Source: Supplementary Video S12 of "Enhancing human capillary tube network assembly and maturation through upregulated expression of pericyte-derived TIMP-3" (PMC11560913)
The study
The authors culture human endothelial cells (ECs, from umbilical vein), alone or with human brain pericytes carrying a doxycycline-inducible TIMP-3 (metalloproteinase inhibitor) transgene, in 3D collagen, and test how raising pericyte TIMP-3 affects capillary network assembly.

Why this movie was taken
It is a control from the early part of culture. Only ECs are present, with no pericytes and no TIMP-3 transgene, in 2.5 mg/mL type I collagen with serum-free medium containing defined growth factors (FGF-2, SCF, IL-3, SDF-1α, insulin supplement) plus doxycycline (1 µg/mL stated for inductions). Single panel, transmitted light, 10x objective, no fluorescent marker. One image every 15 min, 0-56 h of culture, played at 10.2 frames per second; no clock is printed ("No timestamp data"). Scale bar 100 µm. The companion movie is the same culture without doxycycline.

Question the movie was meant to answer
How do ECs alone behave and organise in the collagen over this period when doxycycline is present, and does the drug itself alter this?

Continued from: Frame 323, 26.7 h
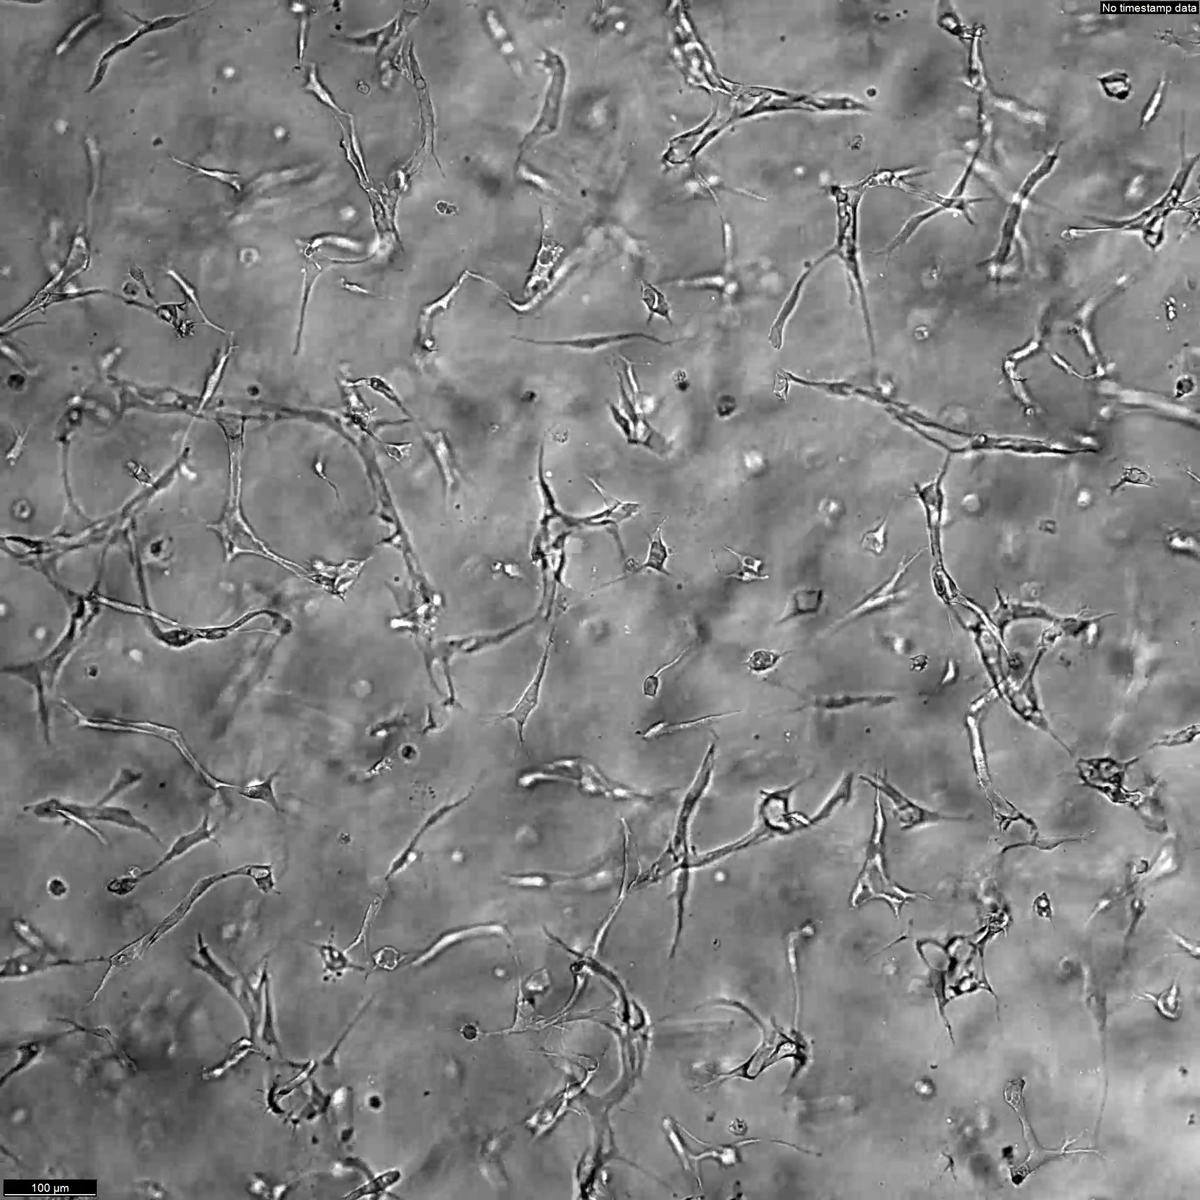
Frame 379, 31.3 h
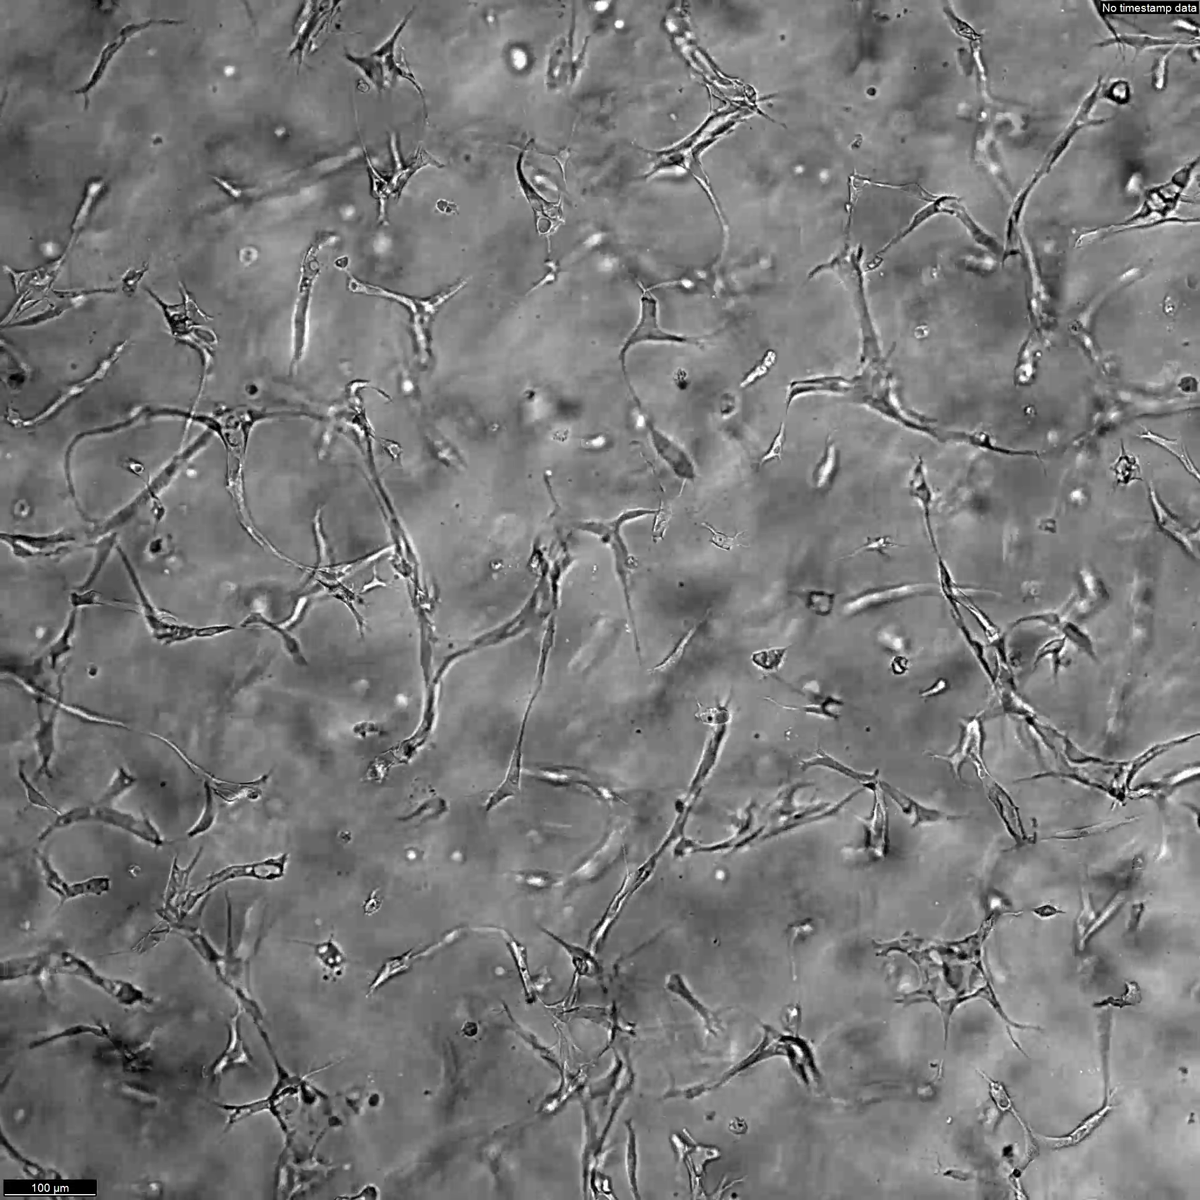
The ECs are now closing meshes, while cords with poorly held ends shorten or split. On the left, the right wall joins the central chain, confirming the contact suspected earlier, and the left wall is a smooth arch, so two loops sit side by side. To the lower left, separate groups have fused into a chain of about 200 µm.

On the right, the thin link to the compact cluster widened by about 29 h, and the cluster unpacked into elongated cells, so its earlier parting was incomplete or reversible. The strand's upper end let go of the long spindle, perhaps shifting tension toward this anchored end. Below the centre, the crossing spindle lost its lower arm and lined up with the cord below. Near the top left, one chain has broken into branched clusters joined by fine threads, probably retraction strands.

The lower-right compartments have opened into a frame with radiating processes, further favouring gel spaces over a sealed lumen. Doxycycline permits this remodelling.

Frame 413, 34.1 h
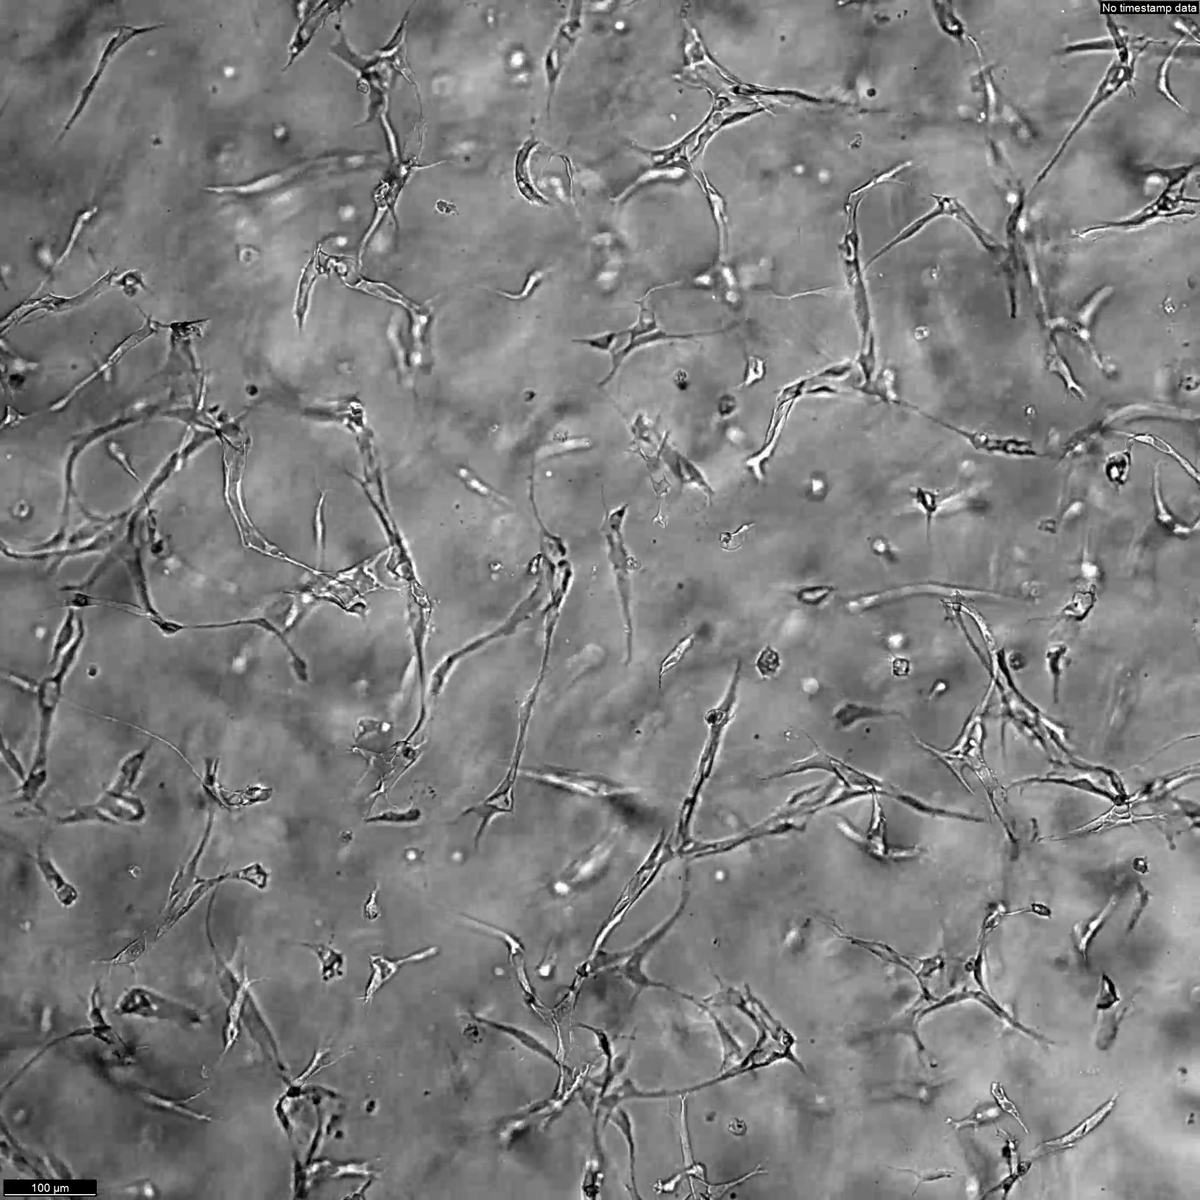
The ECs are redistributing into compact branched networks, with anchored cords shedding cells at their free ends. The main strand on the right, no longer held by the long spindle, had thinned to a thread below its end cell; the thread broke by about 32.8 h, leaving that cell behind while the strand's body drew back a further 25-30 µm and splayed at its lower branches. Probably, tension pulled the body toward its anchored end until the weakest junction failed. Its side branch reached the lower-right frame by about 32.7 h, but the bridge had faded by 33.6 h, so contact alone did not make a stable junction, or it left focus. That frame has meanwhile become smooth, forked arms, consistent with gel spaces between cells.

Near the top left, the split clusters have rejoined and linked to a spindle and a branched cell, forming a chain of about 300 µm; the threads may have served as tracks. Below the centre, a compact group opened into a small mesh joined to its neighbours. The lower-left chain parted, its upper piece now meeting the cell above. Doxycycline permits this partner exchange; sealed lumens remain unproven.

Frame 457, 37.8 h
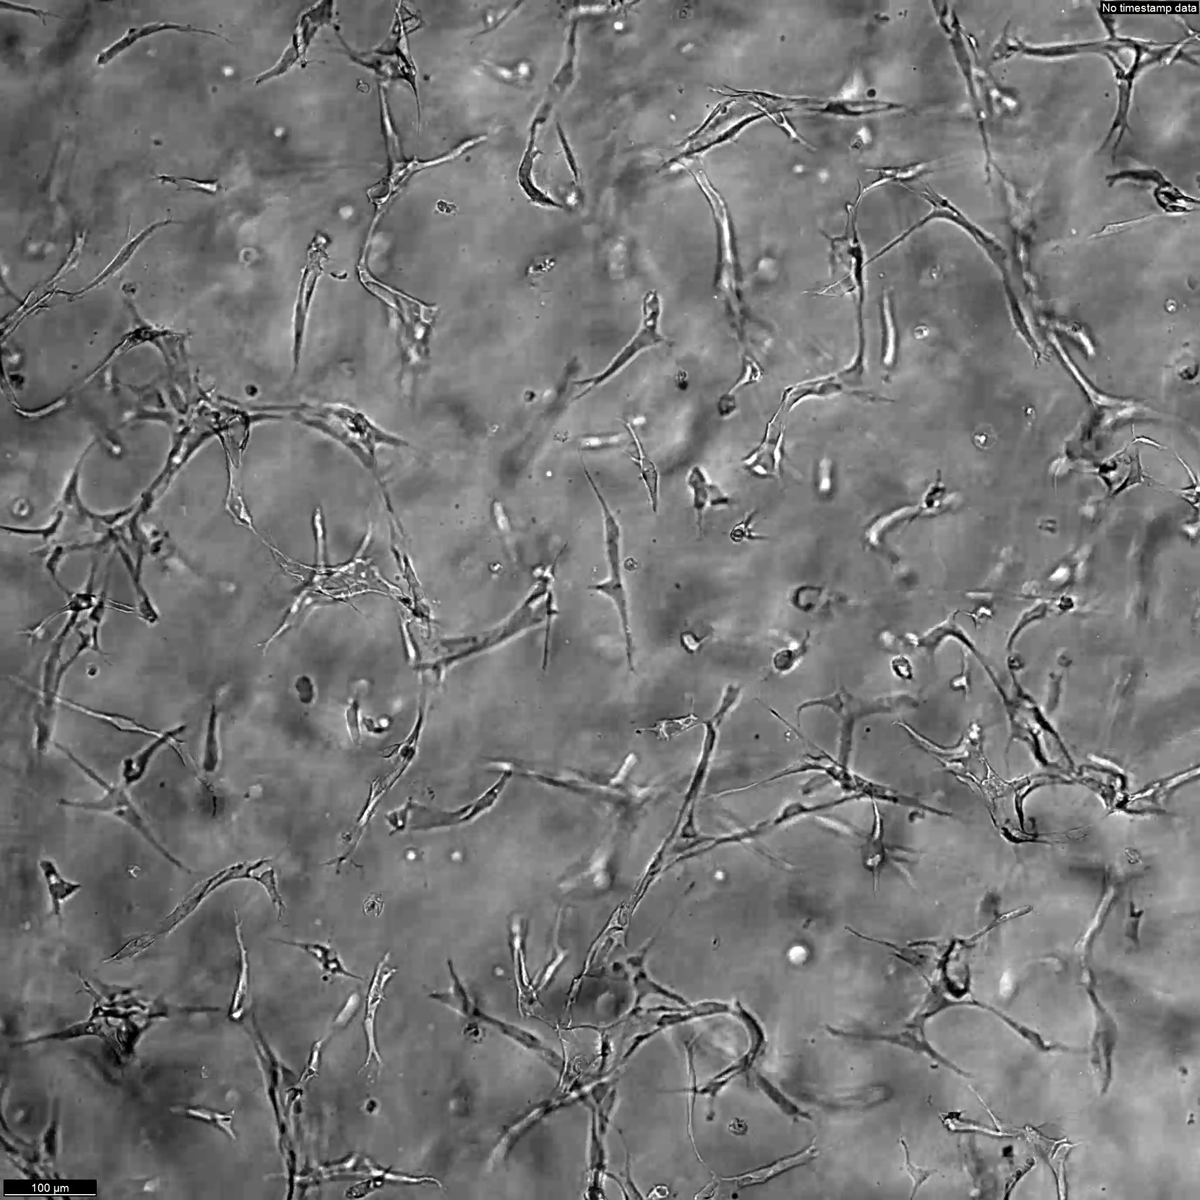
The ECs are still swapping partners, but several new links come from free cells joining standing cords. On the right, a spindle above the main horizontal chain sent a process down to it by about 36.5 h and held on as a T-shaped bridge, although overlap in depth could mimic the join. Farther right, two separate cells stretched toward each other and appear continuous by 37.8 h. Between the main strand and its own forked side branch, an arching process closed a new loop by about 36.5 h.

Near the upper right, the long spindle lost its thin link to the cell on its right, while the upright cord standing on it regained contact with the neighbouring arch. At the centre, the chain dropped its long lower arm but thickened its cord to the mesh's right wall, as expected if contraction favours the stronger anchorage. The small mesh below centre became a smooth hook.

Within the lower-right frame, a cell now has a dark-rimmed pale oval, conspicuous since 36.5 h: possibly a large vacuole, or a cell curled around gel. Recruitment continues in doxycycline.

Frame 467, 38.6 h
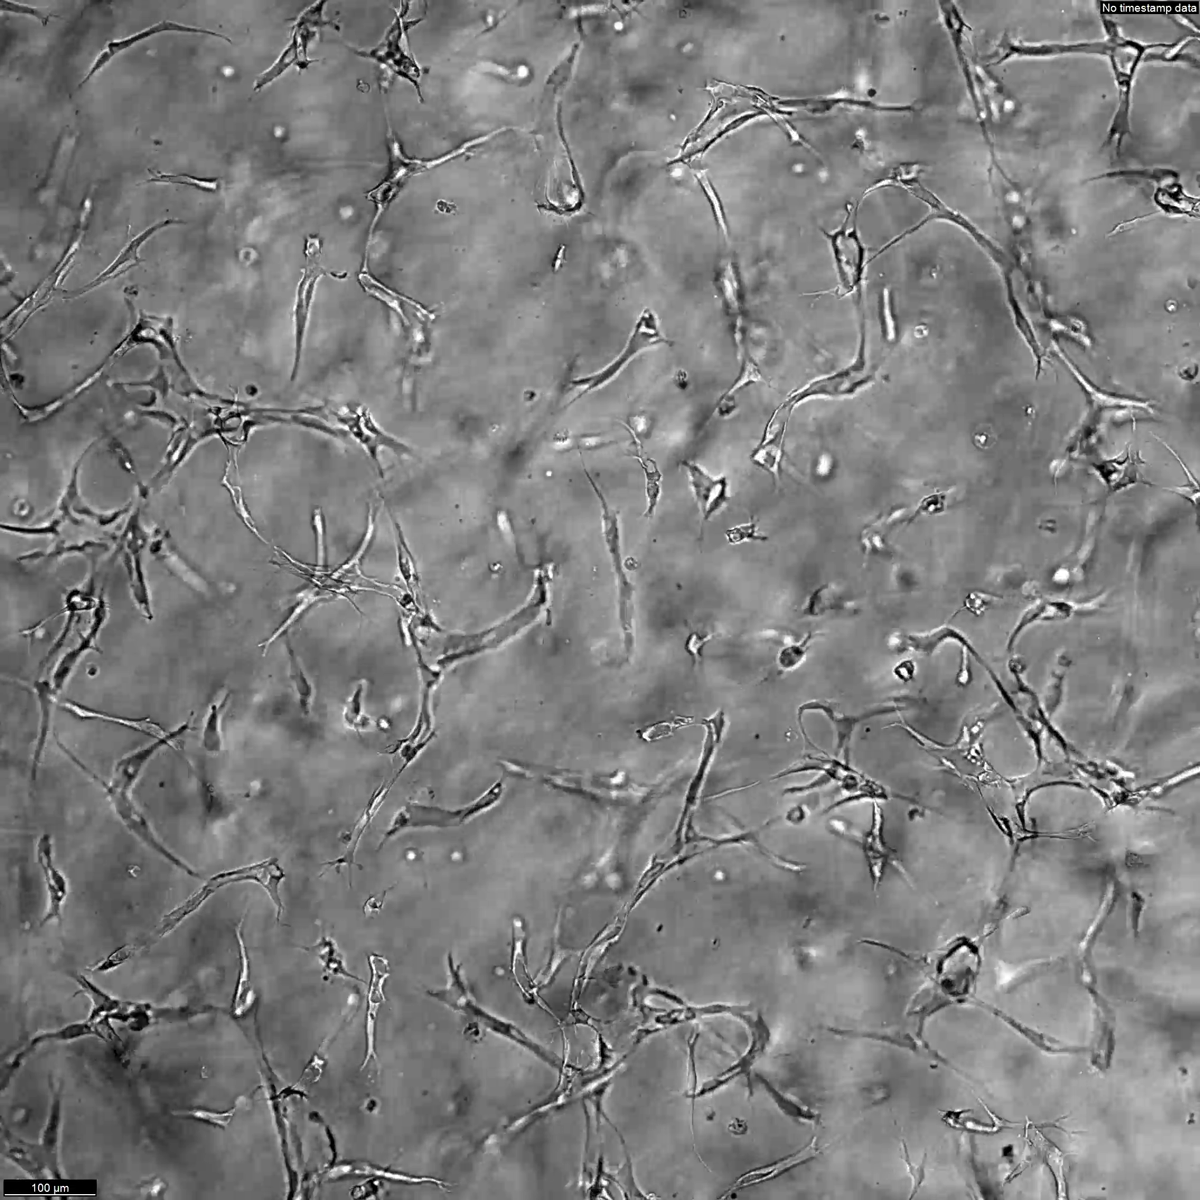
The ECs may be opening fluid-filled spaces while continuing to trade links. In the lower-right frame, the dark-rimmed oval widened from a narrow slit to a rounder space about 40-50 µm across by 38.6 h, and a second slender cell, in the left limb of the upper-right arch, opened a similar oval from about 38 h. Expansion within a cell body fits vacuole fusion, with MT1-MMP making room in the collagen, but cells parting around gel would look similar; persistence would help decide.

Tension-prone bridges remain dispensable. The upper arching link between the main strand and its side branch parted by about 38.4 h, leaving a retracted arm, although a lower arch still ties the two together. The horizontal chain that carries the T-shaped bridge also thinned to a faint thread toward the spindle on its left. The strand's tip instead bent to join a neighbouring cell. Near the top left, a thick connecting cord shrank to a thread while the lower group's side arm reached the adjacent U-shaped cell. A faint, out-of-focus process apparently now connects the frame to the group above. Remodelling thus persists in doxycycline.

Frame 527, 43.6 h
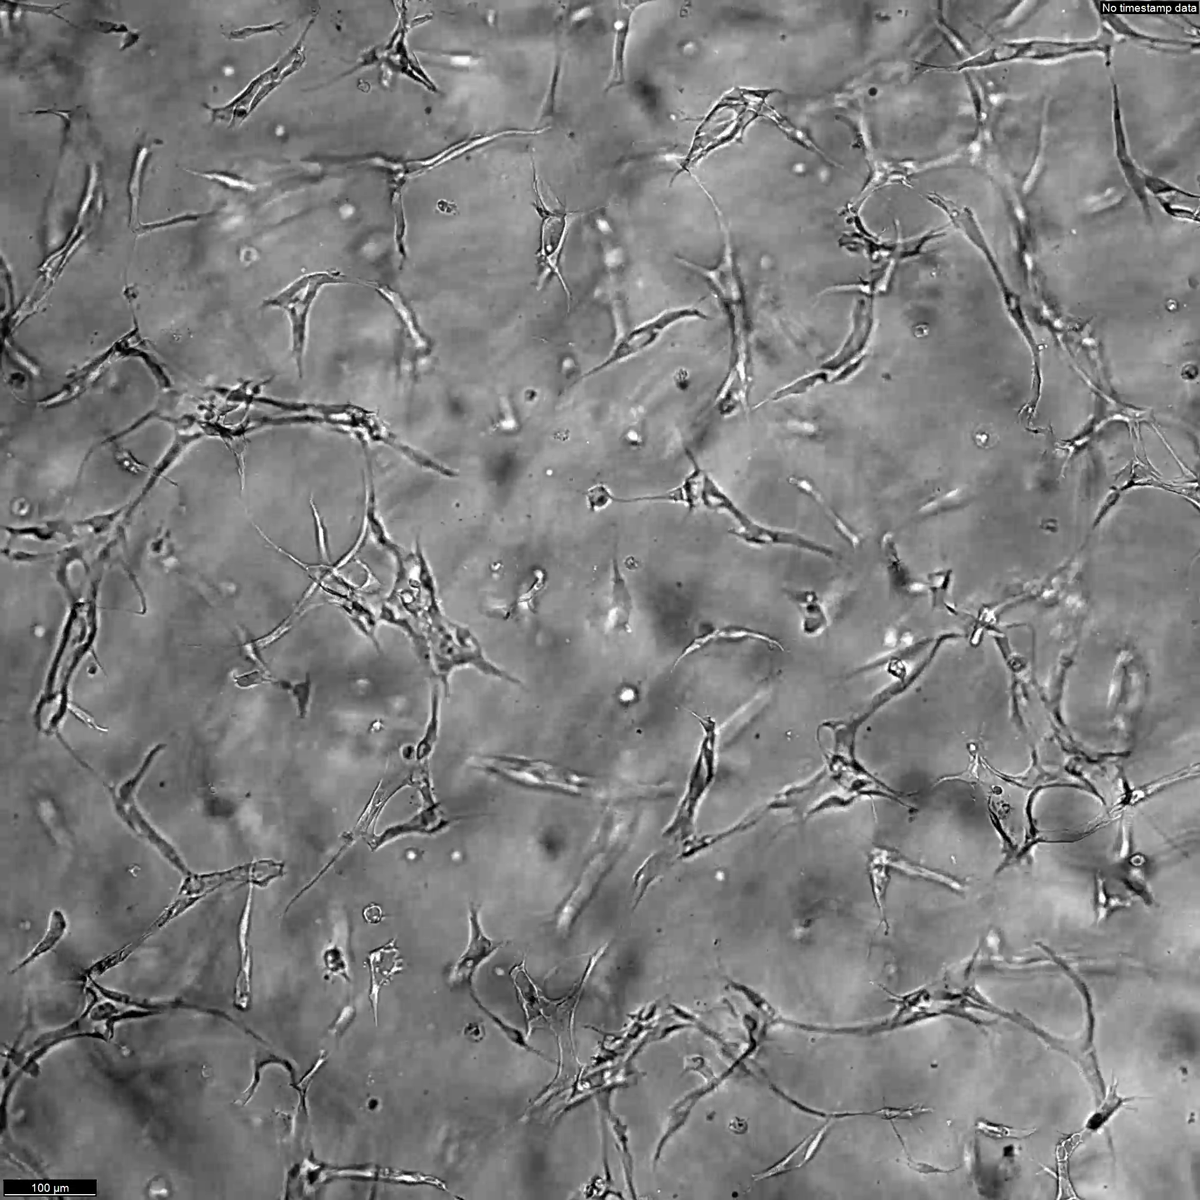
The ECs are joining once-separate groups into longer chains, while spaces that looked like possible lumens fail to last. In the lower-right frame, the dark-rimmed oval opened into an angular outline by about 40 h and flattened away by 42 h. The similar oval in the upper-right arch is also gone, so my earlier vacuole-expansion reading of both now looks unlikely; they were more probably curled or parted cells around gel.

Meanwhile, the frame's left arm met the neighbouring fan-shaped group by about 41 h, making a chain of roughly 400 µm that held to 43.6 h, although its faint process upward was lost. Above it, the lumpy forked group at the middle of the horizontal chain lost even its thread to the spindle on its left by about 39 h, then regained that link by about 41 h. Over the same hours its T-shaped bridge reached the main strand and formed a new connection by 41.6 h. Left of centre, a thick side cord drew into a crowded hub as the old loop wall thinned to a thread.

Repeated probing probably lets lost links re-form, and contraction strengthens anchored ones. Doxycycline still permits fusion.

